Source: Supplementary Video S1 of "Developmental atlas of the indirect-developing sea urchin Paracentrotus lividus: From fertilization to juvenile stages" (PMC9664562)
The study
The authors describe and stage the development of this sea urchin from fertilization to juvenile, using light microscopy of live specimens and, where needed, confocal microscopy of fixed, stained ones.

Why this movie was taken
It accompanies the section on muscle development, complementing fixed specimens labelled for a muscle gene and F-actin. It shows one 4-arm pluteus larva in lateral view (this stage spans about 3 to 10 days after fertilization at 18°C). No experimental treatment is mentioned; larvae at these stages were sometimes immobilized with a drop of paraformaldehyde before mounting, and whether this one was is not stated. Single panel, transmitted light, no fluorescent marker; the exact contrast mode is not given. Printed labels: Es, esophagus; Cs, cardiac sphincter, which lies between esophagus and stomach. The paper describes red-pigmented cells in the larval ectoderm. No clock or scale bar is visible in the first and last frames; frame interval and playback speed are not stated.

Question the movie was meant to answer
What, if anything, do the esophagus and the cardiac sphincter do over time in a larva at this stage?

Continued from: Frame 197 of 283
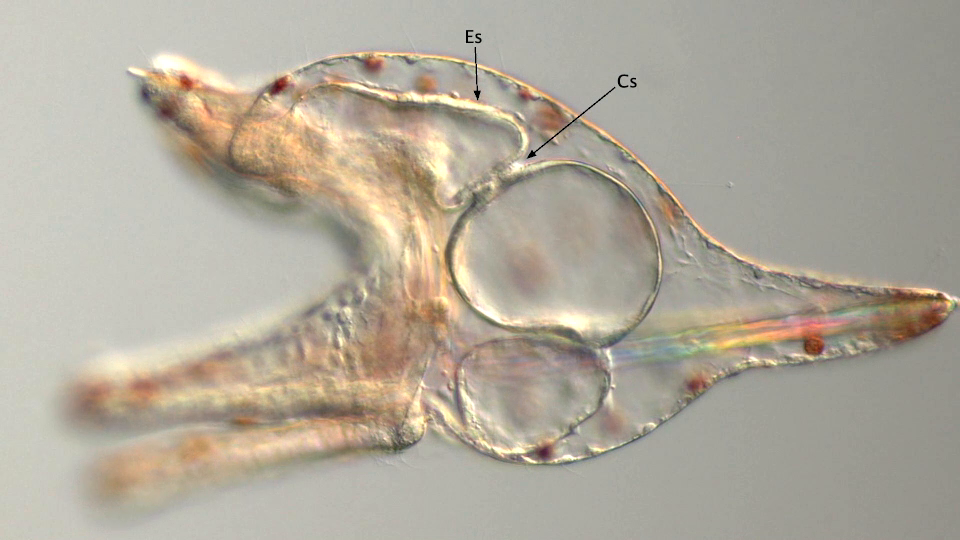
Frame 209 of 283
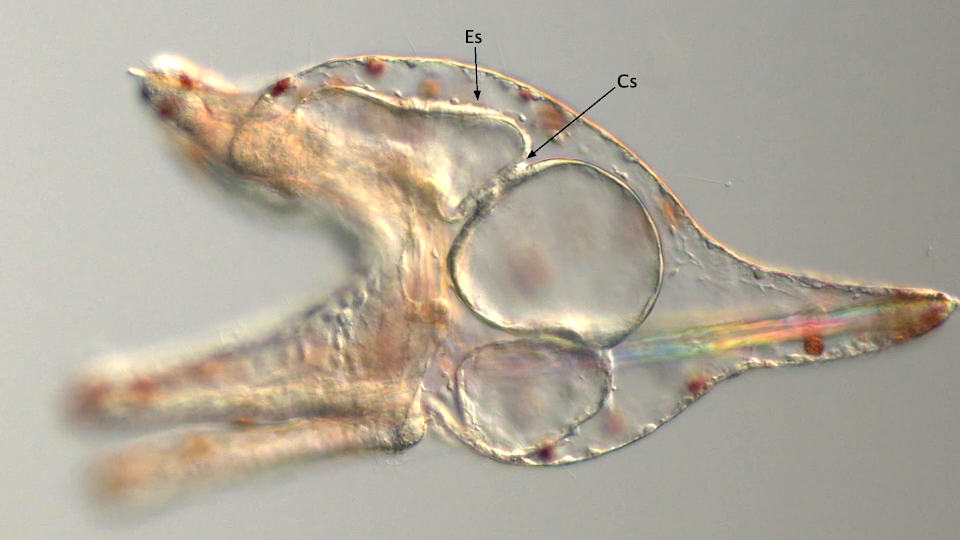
The larva rests and then starts the slow esophageal contraction already seen before the second swallow, because the recording is repeating that passage. The fade into it ends near the middle of the interval, after which the lumen is wide and the thin granular partition lies almost in line with the stomach wall. By the current frame, the aboral esophageal wall thickens, wrinkles faintly and flattens inward, and the oral corner tucks deeper beside the stomach. The stomach shifts very slightly toward the posterior end and the overlying ectoderm dips, while the skeletal rods and arms stay put, so this is not whole-larva drift.

The circumesophageal fibres upstream are probably shortening and tugging on the attached stomach and body wall. The partition spans the passage without thinning, unlike the start of a full swallow. This is not a second example of a partial contraction, so it says nothing about how often such contractions occur.

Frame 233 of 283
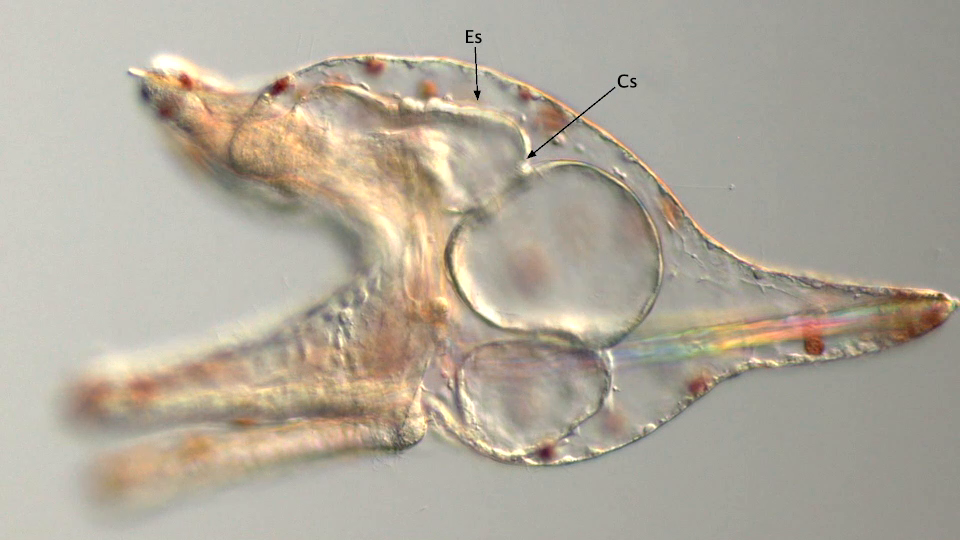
The esophagus again reaches the start of the second swallow, after the repeated partial contraction fades with the sphincter still shut. The count of independent events stays at two swallows and one partial contraction. The identical spacing between the partial contraction and the swallow in the two passes comes from the repeated footage, so it is no evidence for a pacemaker.

The replay does sharpen the contrast between the two kinds of movement. The partial contraction builds and fades over many frames, mainly in the upstream wall, and leaves the sphincter's granular seal intact. The swallow arrives abruptly: in the current frame, the aboral wall is sharply creased partway along, the opposite wall has bulged inward, and faint pleats cross the narrowed lumen. The partition has thinned into a blurred band, so it is probably starting to yield, although no clear gap is visible. Faster or wider recruitment of fibres could explain the difference, but nothing here reports muscle activation directly.

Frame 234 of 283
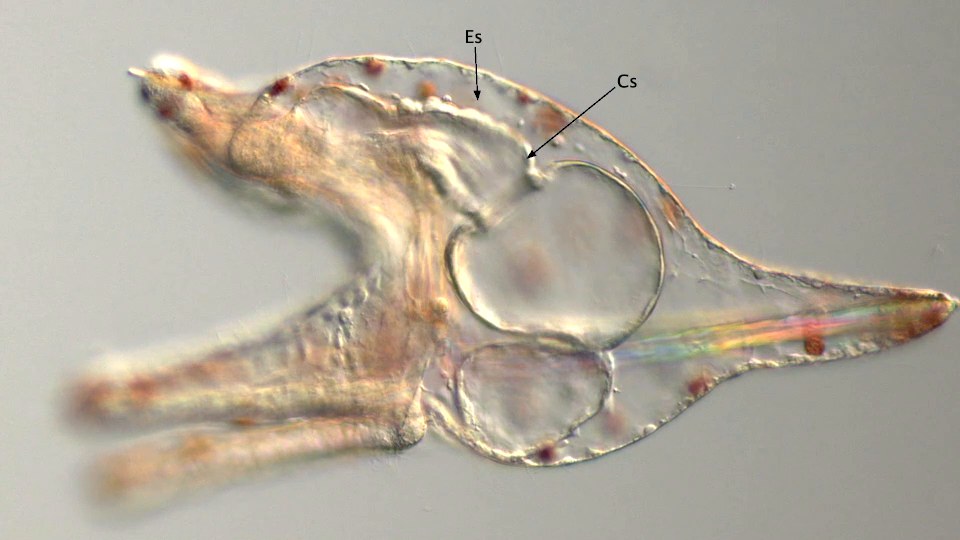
The cardiac sphincter opens as the contraction spreads down the esophagus, in the second showing of the second swallow. In this single step, the aboral wall changes from a crease partway along to a thick, scalloped sheet reaching the sphincter. The oral wall, which bulged inward with a deep corner beside the stomach, is pulled into a thick, straight band, and pleats run along the narrowing funnel. The blurred partition has cleared into two compact lips turned toward the stomach, with a gap crossed only by a faint line, probably the out-of-focus rim.

The sphincter's cells are probably gathered into the lips as the ring relaxes and the shortening esophagus spreads it. Narrowing is visible before the clear gap, as it was in the first swallow, so both separate swallows agree on that order. The stomach bulges very slightly toward the posterior end, from incoming fluid or a mechanical push, but no bolus is visible.

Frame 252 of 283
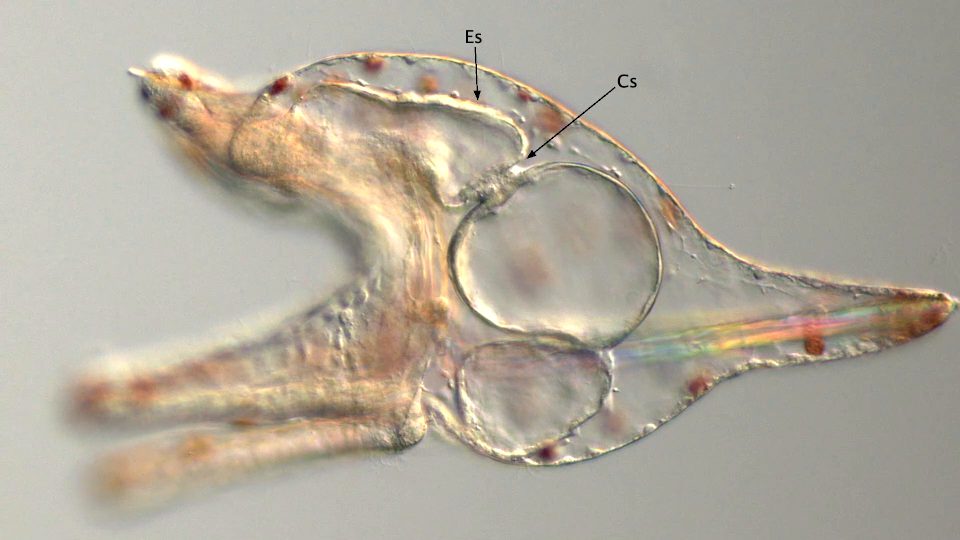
The esophagus completes the replayed second squeeze and relaxes as the cardiac sphincter closes. At the peak, three frames after the previous one, the wall beside the sphincter is pulled furthest in, deep pleats run along the funnel and the lips stand widely apart. The wall then bows outward and the pleats fade while only a smooth, partial band, densest beside the oral lip, spans the gap. The granular partition re-forms quickly after that, and the esophagus approaches its wide resting shape while the seal becomes slightly thicker and lumpier.

The circumesophageal fibres probably let go first, allowing the wall to recoil and refill the lumen. The denser oral side hints that sphincter tissue may spread across from that lip, although an obliquely viewed ring could look the same. Continued thickening after the esophagus has nearly settled suggests that the sphincter also tightens by itself, through ring contraction or slower elastic recoil. The same tiny speck shows beneath the closing lips as in the first showing, so it is one particle seen twice, and still not seen crossing.

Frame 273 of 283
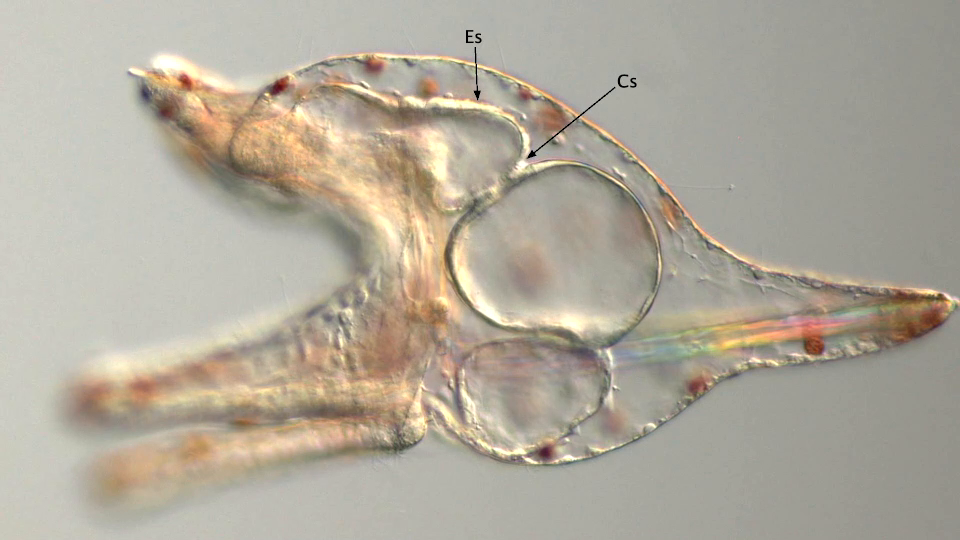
The larva begins the recovery from its second swallow, and then the recording fades back to the rest just before that swallow. For the first few frames the esophagus rests with a wide lumen while the sphincter's granular lips start to flatten, as in the first showing. From about frame 260 the flattening seems to finish far sooner than before, but this is one view dissolving into another: the thick seal after the swallow fades out while the thin seal from before it fades in. The sphincter did not settle faster this time.

By the current frame, the aboral esophageal wall dips inward partway along, upstream of the sphincter, and the stomach bulges slightly. The partition has thinned further but still spans the passage. These are the opening steps of the second swallow, now shown a third time, so the apparently short rest before it does not show how soon the muscles can fire again.

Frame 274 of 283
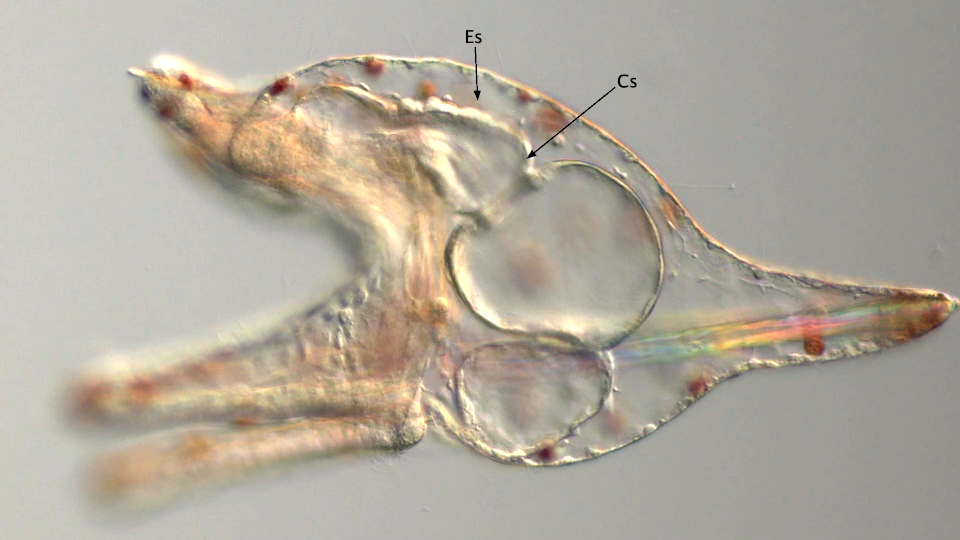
The cardiac sphincter opens as the esophagus shortens along its length, in the third showing of the second swallow. The moment caught falls a fraction of a frame earlier than in the previous showings, so it fills in a slightly earlier stage of the opening. The granular partition has separated into two compact lips turned into the stomach, with a broad gap crossed only by a faint line, probably the out-of-focus rim. The aboral wall is scalloped down to the sphincter, while the rounded oral corner is being pulled up into a thick, straight band.

The lumen is far from its narrowest, so wide opening does not wait for peak squeeze. Relaxation of the ring plus pull from the esophageal wall probably spreads the lips together. The stomach bulges very slightly toward the posterior end, but no bolus is visible.

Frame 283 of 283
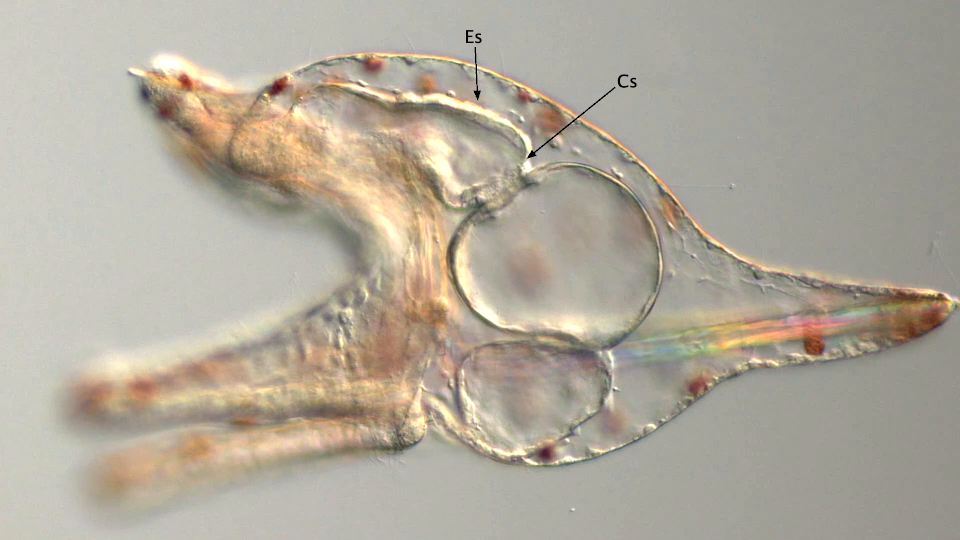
The esophagus completes the same second squeeze and relaxes as the cardiac sphincter closes. At the peak, the aboral wall beside the sphincter is pulled nearly straight, deep pleats run along the funnel and the overlying ectoderm dips inward. The wall then bows outward and the pleats fade while a smooth, faint band spans the gap between the lips. By the current frame, that band has become a granular partition, thickest beside the oral lip, and the ectoderm has largely recovered. The tiny speck beneath the lips appears once more at the same place, which confirms that this is the earlier event. The circumesophageal fibres probably release before the sphincter tightens or recoils.

Over the whole movie, the repeated footage reduces to two different full swallows and one slow, partial contraction. They show that this larva's esophageal muscles already work, and that in both swallows the squeeze is coupled to sphincter opening and reclosure. No bolus is seen passing, so transport itself, and whether nerves or mechanics provide the coupling, remain unresolved.

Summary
In this pluteus, circumesophageal muscle probably squeezes the esophagus while the cardiac sphincter opens to the stomach. The movie is edited, and only frame numbers are available for timing. Two stretches of recording, joined by a fade (frames 49–62), show a first swallow (from frame 3) and then a slow, partial contraction (frames 64–80) and a second swallow (from frame 90). From frame 144 the footage repeats: frames 144–261 are frames 1–118 again, and after another fade frames 273–283 show the second swallow a third time. There are therefore two independent swallows and one partial contraction.

At rest, the esophagus is wide and a granular partition closes the sphincter. In each swallow, the aboral esophageal wall creases partway along and the shortening spreads to the sphincter. Within one or two frames, the partition separates into two lips (frames 4 and 91). The esophagus becomes a pleated funnel, most drawn in beside the sphincter at frames 7 and 94, and the overlying ectoderm dips inward. The esophagus then begins to widen before the partition re-forms (frames 10–11 and 99–100). The closed lips thicken, then slowly flatten over tens of frames. The partial contraction draws in the upstream wall without opening the sphincter.

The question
The esophagus contracts in waves, and the cardiac sphincter opens and recloses with each full contraction. The movie shows this clearly for this larva, in two separate swallows (frames 3–11 and 90–100). In the second, the upstream wall is already moving back when the wall beside the sphincter is furthest in, which fits a descending wave. Coordination is clear, but its cause is not: the partition starts to thin at about the same time as the esophagus creases, and shared signalling and mechanical pull both remain possible. Food transport is not shown. Contraction rates cannot be given, because the frame interval is unknown and the two swallows lie in separate stretches joined by a fade. In another sea urchin, control larvae given algae swallowed at least once per minute, and knocking down the muscle protein troponin-I sharply reduced swallowing [PMC5341096]. One larva, whose preparation is not stated, cannot establish what is typical of the stage.

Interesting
1. The partial contraction is slow and mainly upstream. It builds over about six frames, against one or two for the start of a swallow; the wall beside the sphincter moves only about a fifth as far, and the seal holds. A different set of fibres, or a wave that fails to spread, could explain it. I have low confidence with one example. Long, unedited timed recordings of many larvae, with calcium imaging of muscle and nerves and blockers of neural transmission, could test this.

2. The sphincter keeps reshaping long after the esophagus relaxes: the seal first thickens, then slowly flattens. Both swallows show this, although neither recovery is filmed to its end. Fading sphincter contraction or epithelial recoil could explain it. The sphincter has its own myosin-expressing endodermal cells in another sea urchin [PMC4175510], so active tightening is plausible. Live actin imaging, myosin inhibition and laser cuts at the lips would separate these.

3. A tiny speck shows inside the stomach outline just beneath the sphincter as the second swallow ends (frames 98–101). It could be a particle that has just been swallowed, but it was not seen crossing and its depth is unknown. Fluorescent beads as food, with focal stacks, would show whether each squeeze delivers particles.

